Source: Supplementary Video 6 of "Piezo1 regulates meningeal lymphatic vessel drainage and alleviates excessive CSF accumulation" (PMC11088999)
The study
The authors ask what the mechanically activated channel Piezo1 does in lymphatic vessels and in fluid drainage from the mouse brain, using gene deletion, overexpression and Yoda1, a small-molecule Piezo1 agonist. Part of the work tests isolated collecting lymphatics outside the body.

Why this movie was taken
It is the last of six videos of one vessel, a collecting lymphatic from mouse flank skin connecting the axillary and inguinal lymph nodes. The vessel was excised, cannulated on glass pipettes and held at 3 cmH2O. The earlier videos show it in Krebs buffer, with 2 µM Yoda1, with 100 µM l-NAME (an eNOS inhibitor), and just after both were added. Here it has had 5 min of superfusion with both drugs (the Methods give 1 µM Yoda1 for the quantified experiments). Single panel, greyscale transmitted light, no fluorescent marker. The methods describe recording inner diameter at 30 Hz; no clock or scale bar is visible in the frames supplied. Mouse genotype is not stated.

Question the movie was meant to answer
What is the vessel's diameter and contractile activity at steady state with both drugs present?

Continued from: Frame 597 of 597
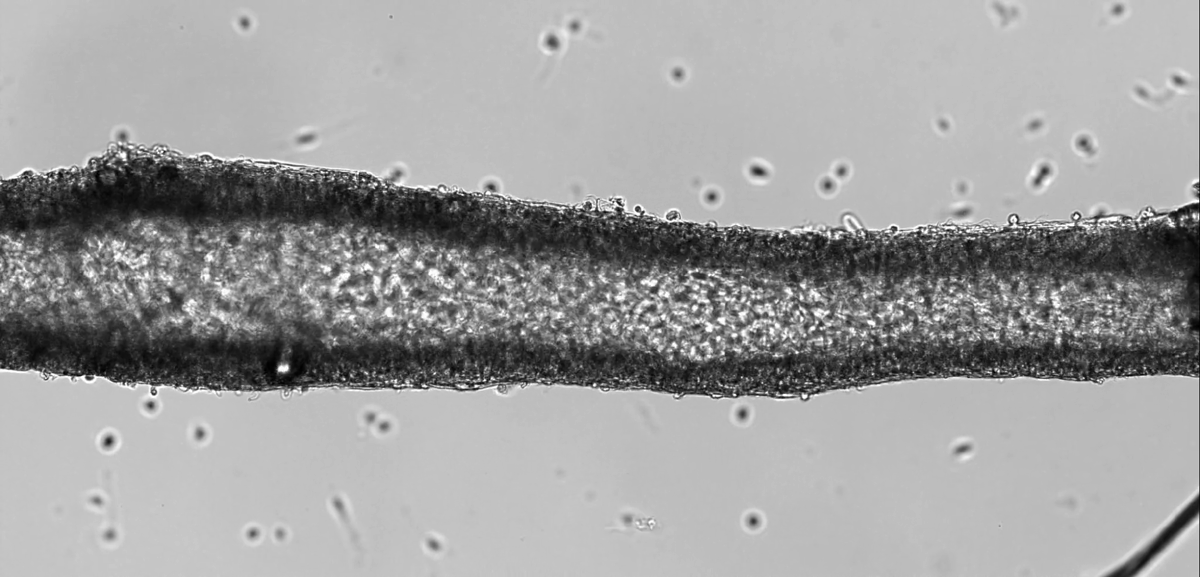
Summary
A collecting lymphatic pumps because coupled muscle cells fire spontaneously and squeeze against background tone; endothelial Piezo1, eNOS and nitric oxide normally can restrain them. In Yoda1 plus l-NAME, this muscle beats throughout, 47 times in 597 frames. Each shallow wave starts at or beyond the narrower end, reaches the middle about two to five frames later and the far wider end one or two frames after that. In the middle the lumen loses roughly a quarter of its width, then refills without ever emptying.

The rate wanders: cycles take 10–11 frames at first, about 14 from roughly frame 150 to 430, about 11 near frames 460–550, and about 12 at the end. The refilled lumen follows it, about 5% wider when beats are slower, but there is no net drift in tone. The first companion recording has almost the same number of frames and is described as about 2 min long. If that holds here, a frame is about 0.2 s and the vessel beats roughly 20–30 times a minute, not at the rate 30 Hz would imply.

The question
Answered, apart from absolute diameter, which needs a scale. With both drugs present, the vessel keeps a narrow, stable resting lumen and contracts often, with neither progressive dilation nor spasm. The companion recordings give the comparison. In Krebs it beats 45 times per recording; after 5 min in Yoda1 alone it dilates, with the middle lumen about a fifth wider than in Krebs, and beats only 13 times, with irregular long pauses. In l-NAME the resting lumen is about a seventh narrower than in Krebs, with 47 beats. Adding Yoda1 to l-NAME leaves it there, both at once (48 beats) and after 5 min (47 beats). Blocking eNOS therefore removes both the dilation and the slowing, as expected if Yoda1 acts largely through nitric oxide. This is one vessel, without a second Yoda1 challenge free of l-NAME, so a fading response to the agonist is not excluded.

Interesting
1. The pacemaker quickens and slows, and the same wandering between about 11 and 14 frames per beat appears in Krebs before any drug. I am confident that neither drug is needed for it. Bath temperature or intrinsic calcium cycling could drive it. Logged temperature and muscle calcium imaging would test this.

2. Strokes are larger when beats are slower: the middle lumen closes nearly 50% farther in 14-frame than in 10-frame cycles (correlation about 0.85). Much of the gain is fuller refilling. Longer filling or calcium recovery could explain it. Electrical pacing at set rates would test it.

3. Waves keep one direction, and the narrower end is reopening before the middle is tightest, which may waste stroke. With Yoda1 alone, after long pauses, the whole segment contracts almost together, within about two frames instead of five or six. Incomplete recovery at short intervals could slow conduction, though dilation or nitric oxide could also matter. In cannulated rat lymphatics, contractions nearly always start at or near an end (PMC12148206), so the preparation may set the site. Multi-site diameter maps, paced at different rates, would discriminate.

